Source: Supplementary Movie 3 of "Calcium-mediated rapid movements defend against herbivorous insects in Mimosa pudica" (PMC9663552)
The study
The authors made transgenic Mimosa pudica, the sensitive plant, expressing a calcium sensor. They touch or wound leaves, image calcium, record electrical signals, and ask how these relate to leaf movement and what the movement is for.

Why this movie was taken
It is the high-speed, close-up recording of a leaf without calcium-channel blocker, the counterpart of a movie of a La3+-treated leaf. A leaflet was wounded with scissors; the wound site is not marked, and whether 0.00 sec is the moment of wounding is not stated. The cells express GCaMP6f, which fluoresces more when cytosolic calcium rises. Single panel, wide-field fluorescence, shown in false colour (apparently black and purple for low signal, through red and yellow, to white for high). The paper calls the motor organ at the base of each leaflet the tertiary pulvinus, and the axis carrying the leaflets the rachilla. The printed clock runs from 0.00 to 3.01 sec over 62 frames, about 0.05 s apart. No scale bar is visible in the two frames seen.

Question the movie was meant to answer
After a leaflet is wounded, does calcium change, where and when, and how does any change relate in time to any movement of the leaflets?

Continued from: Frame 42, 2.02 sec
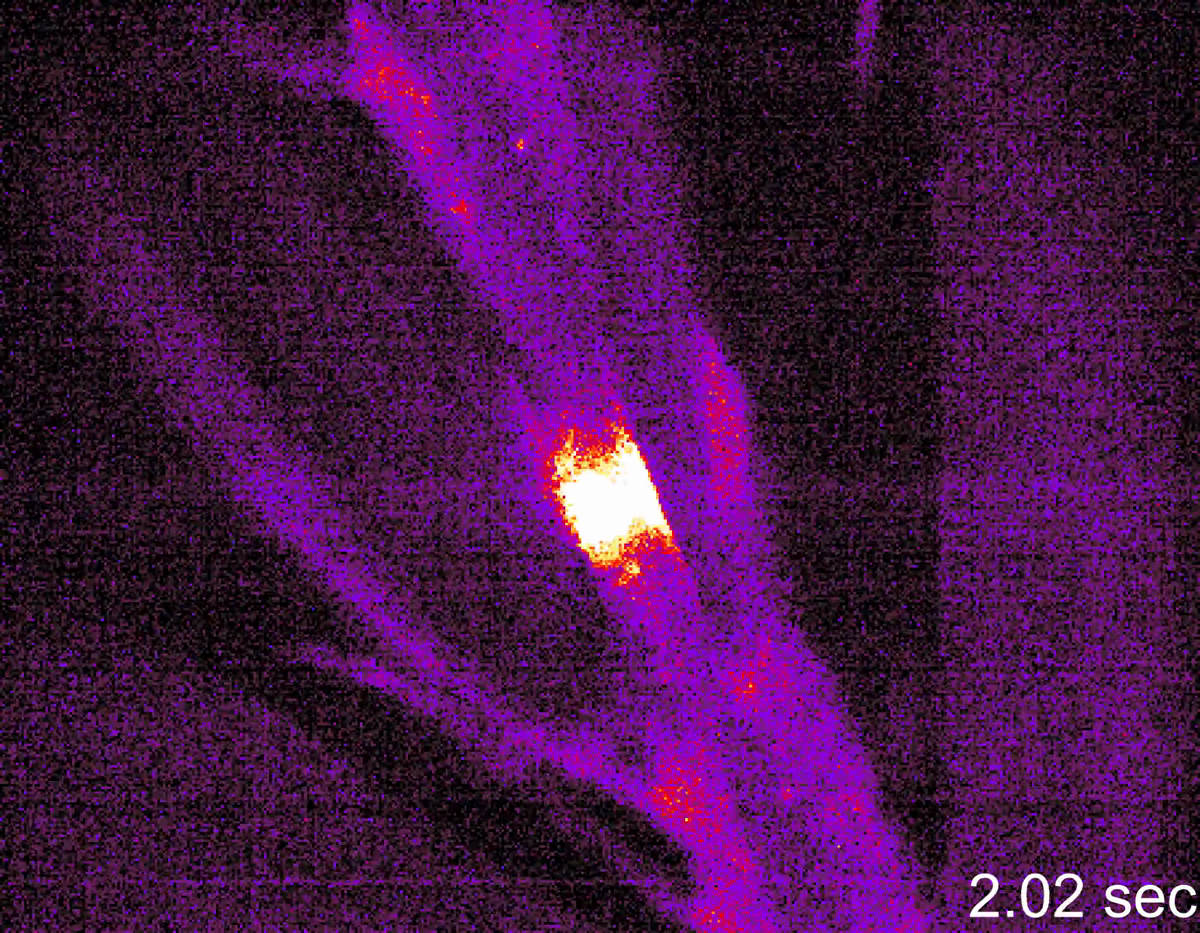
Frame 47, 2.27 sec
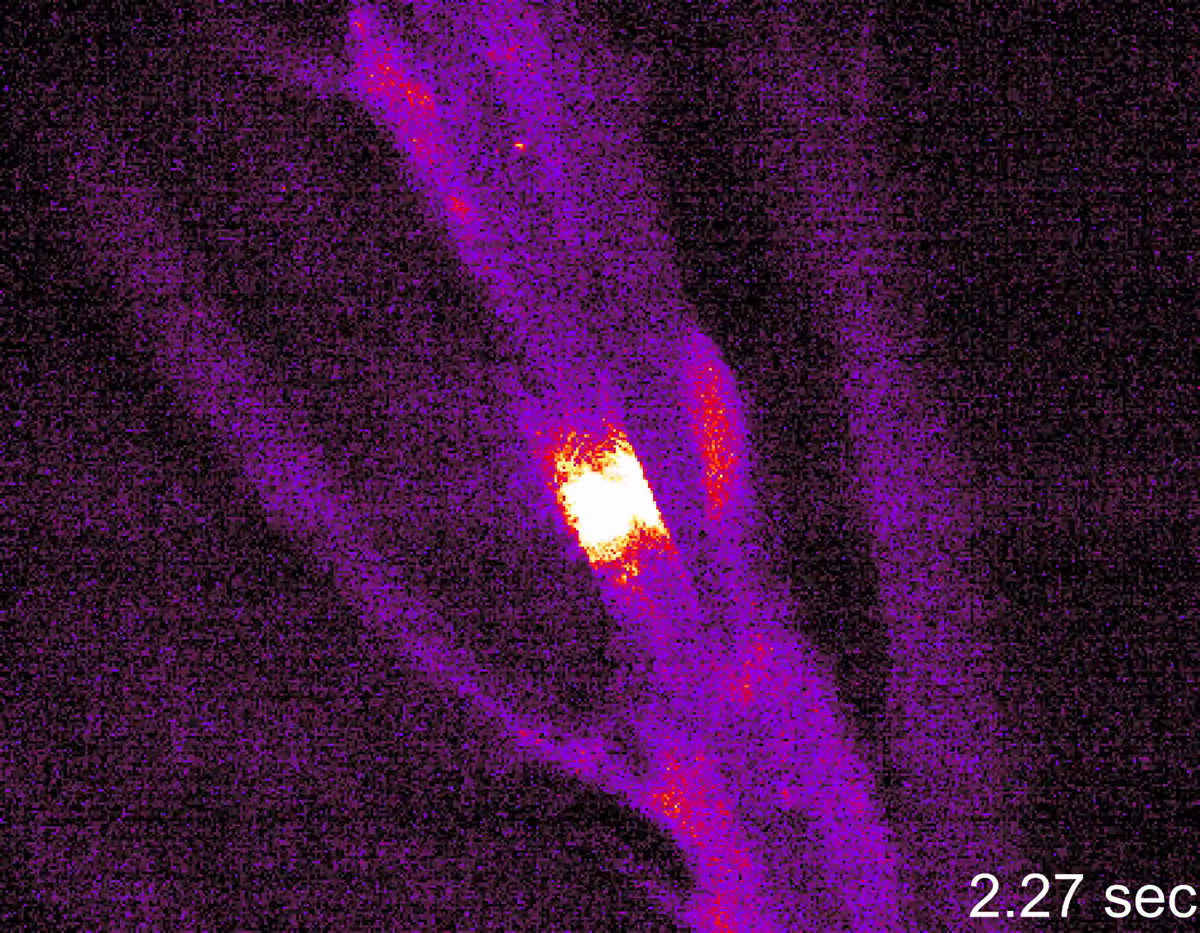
The basal pair's leaflets keep folding, so their pulvini, still out of view, are probably well into ion and water loss. One blade turns from a broad sheet into a narrow band, its far margin closing faster than its near one, as expected of a blade rotating edge-on. The opposite blade sweeps at a comparable pace across the dark gap until its leading margin reaches the folded leaflet ahead of it, closing the gap from its free end toward its base, so it pivots about its joint. GCaMP6f stays low in both moving blades, consistent with motion driven at the joint.

At the visible pair, the saturated zone barely changes its outline and its leaflets shift only slightly. Calcium is therefore still high about 1.25 s after the surge, as folding slows, probably because motor cells near their shrinkage limit or the blades meet resistance. The edge patch beside these pulvini brightens until about 2.0 to 2.3 sec while hardly moving, which keeps a modest local calcium rise possible, though edge-on tissue could still explain it. No other pulvinus is in view to compare.

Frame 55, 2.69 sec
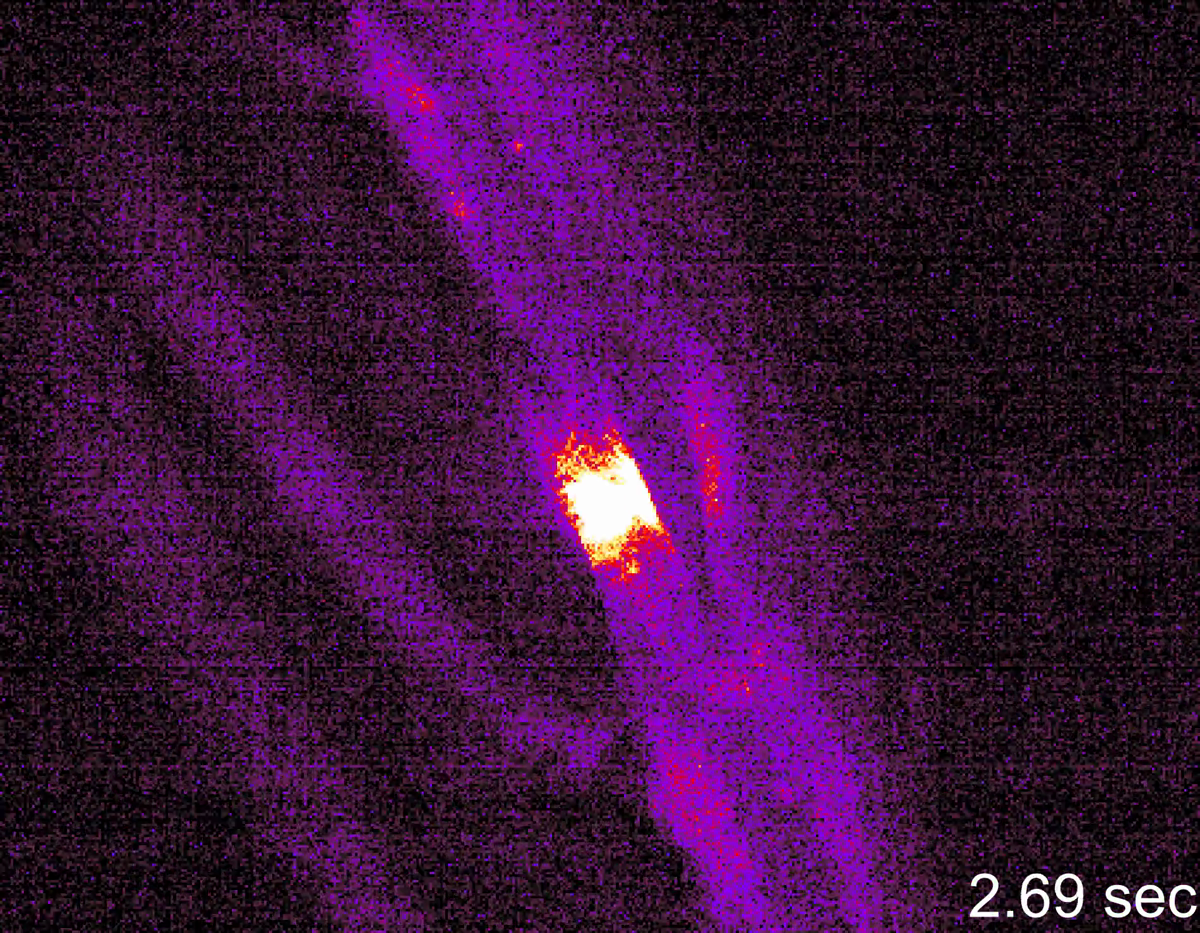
The basal pair of leaflets completes much of its swing. One of its blades crosses the remaining gap and reaches the leaflets already folded at the bright pulvini by about 2.5 sec, becoming hard to separate from them. On the other side the opposite blade continues inward, and from about 2.3 to 2.4 sec its trailing margin comes into view and sweeps toward the rachilla with only darkness behind it. This is the same sequence the earlier pair showed, a leading margin and then a trailing one, so no further leaflet need be invoked yet.

At the bright pulvini, GCaMP6f stays saturated about 1.7 s after the surge, with only slight margin loss, although their leaflets have almost stopped. Calcium therefore outlasts rapid folding there. The nearby edge patch narrows and fades, which fits a small calcium decline or further turning or covering of the tissue.

The strip joining this pair's folded blade to the rachilla on the basal side parts, so it was overlap by the blade's basal lobe rather than an attachment. That site shows no sign of a pulvinus, and the faint patches there need no calcium explanation.

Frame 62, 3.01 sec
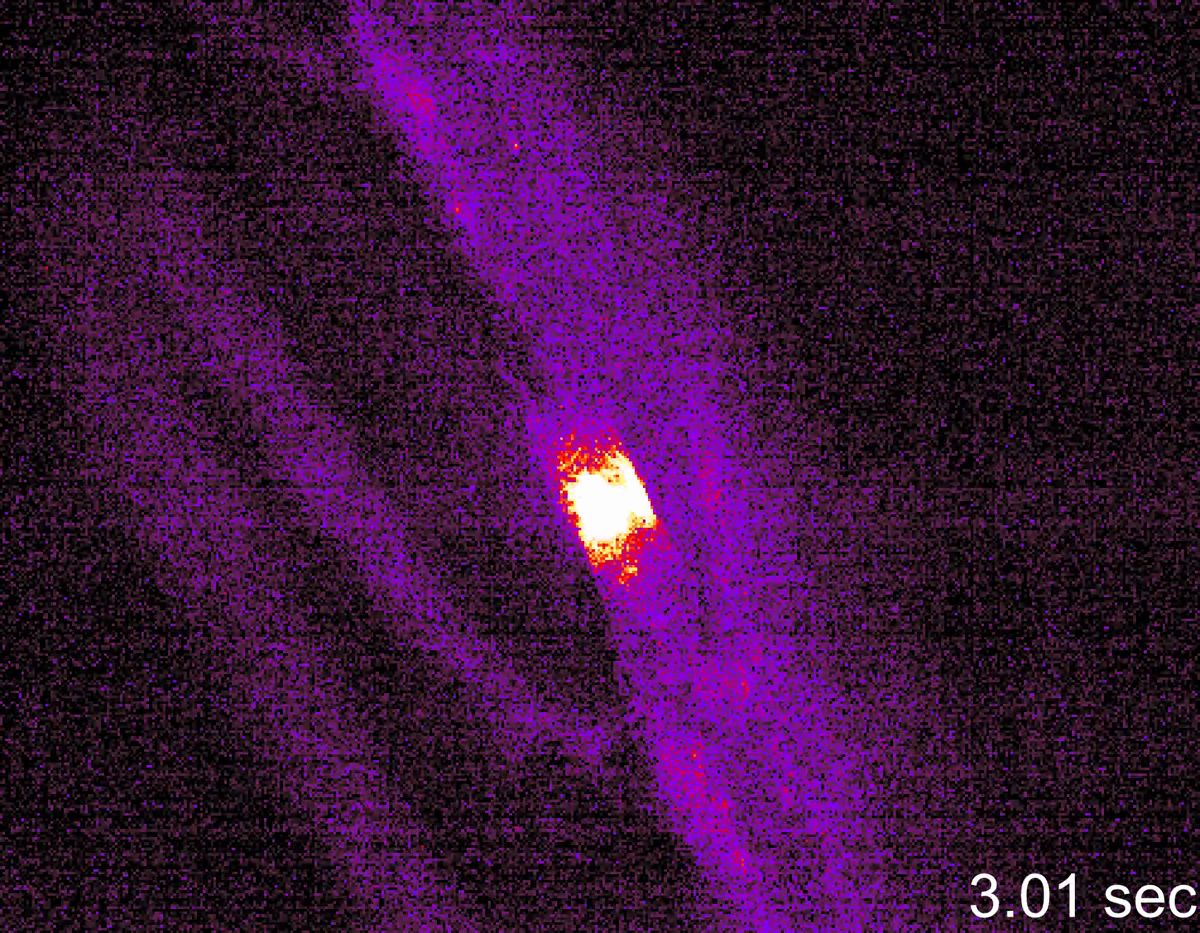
The visible pulvini now hold their leaflets nearly folded with calcium still high, while other leaflets keep closing. GCaMP6f remains saturated 2 s after the surge, in a zone about one sixth of its largest area. That zone still shrinks slightly while the leaflets barely move, so tilting explains this less well than before. Calcium may be starting to fall at the edges as pumps and transporters remove it, although overlying blades could also dim them.

On one side, this pair's own blade creeps inward and the basal pair's blade behind it sweeps faster toward the rachilla. On the other, a diffuse, out-of-focus blade enters at 2.76 sec and crosses the dark gap to the folded stack by about 3 sec. This is probably the next leaflet toward the base, starting about 0.9 s after the basal pair, which would continue the tip-to-base recruitment. The edge patch fades as diffuse tissue fills in around it, so covering explains that fading better than a calcium decline.

Across the movie, the one pulvinar pair in view surges about one frame before its leaflets move, and calcium outlasts their rapid folding. This fits calcium helping trigger motor-cell water loss, but timing alone cannot show that it is needed.

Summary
A wounded *Mimosa* leaf folds its leaflets pair by pair, each pair driven by tertiary pulvini whose motor cells are known to lose ions and water on one side (PMC7284940). The one pulvinar pair in view held a steady, moderate GCaMP6f signal until 0.96 sec, although the tipward neighbour had been closing since about 0.39 sec. Calcium then jumped to display saturation by 1.01 sec and filled both leaflet bases by 1.07 sec, when their blades began to swing. Folding was fast through about 1.7 sec and nearly over by 2.3 sec, yet the core was still saturated at 3.01 sec. The basal pair moved from 1.89 sec, both sides together, and probably a further leaflet on one side from about 2.76 sec.

Closure therefore ran from tip to base, a pair every 0.65 to 0.9 s, with the blades sweeping toward the tip and over the pair before them. The paper's whole-pinna movie, wounded at the tip, shows the same order, about 0.5 s per pair.

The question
Partly answered. Calcium rises abruptly in the visible pulvinar pair, and the blades there swing about one frame (0.05 s) later. The frames from 0.96 to 1.07 sec show this order, and those to 3.01 sec show that calcium outlasts the main movement. Saturation is detected more easily than slight bending, so the exact lead is uncertain. One blade's outer margin crept inward before the surge, but its base did not move, so this was probably the tipward leaflet's doing.

The evidence comes from one pair. The pulvini of the other closing leaflets are out of view, so their calcium timing is unknown. The wound is not marked, so the delay from wounding cannot be measured. In the paper's La3+ counterpart movie, filmed for 30 s in a similar view, the pulvini keep their resting glow and no leaflet moves. A La3+-sensitive step is thus probably needed, in keeping with older work in which La3+ stopped tertiary pulvini folding (PMC7284940). That movie cannot say whether the step lies in the pulvinus or in the signal's travel to it.

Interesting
First, calcium surges at the leaflet bases and the rachilla between them, with no clear wave along the rachilla in this view. Yet another movie of the same study, apparently showing the underside, has calcium running along the wounded leaflet's vein and then continuously both ways along the rachilla. The wave is therefore probably hidden here by depth or overlapping tissue rather than absent. I am fairly sure of that; whether voltage or calcium leads it needs both recorded at successive nodes.

Second, calcium stays high about 2 s after onset although folding has nearly stopped. It may keep the motor cells from recovering turgor. Persistence is clear, its function a guess. The bright area falls to about one sixth, but tilting, covering and saturation hide how much of that is calcium decline. Lower-gain imaging through reopening, with calcium pumps inhibited, could test this.

Third, the surge fills much the same region that glowed before it, and pulvini glow at rest in the whole-pinna and La3+ movies too. Pulvinar cells may keep higher resting calcium or simply express more sensor; the overlap is clear, the cause is not. A ratiometric sensor would separate the two.

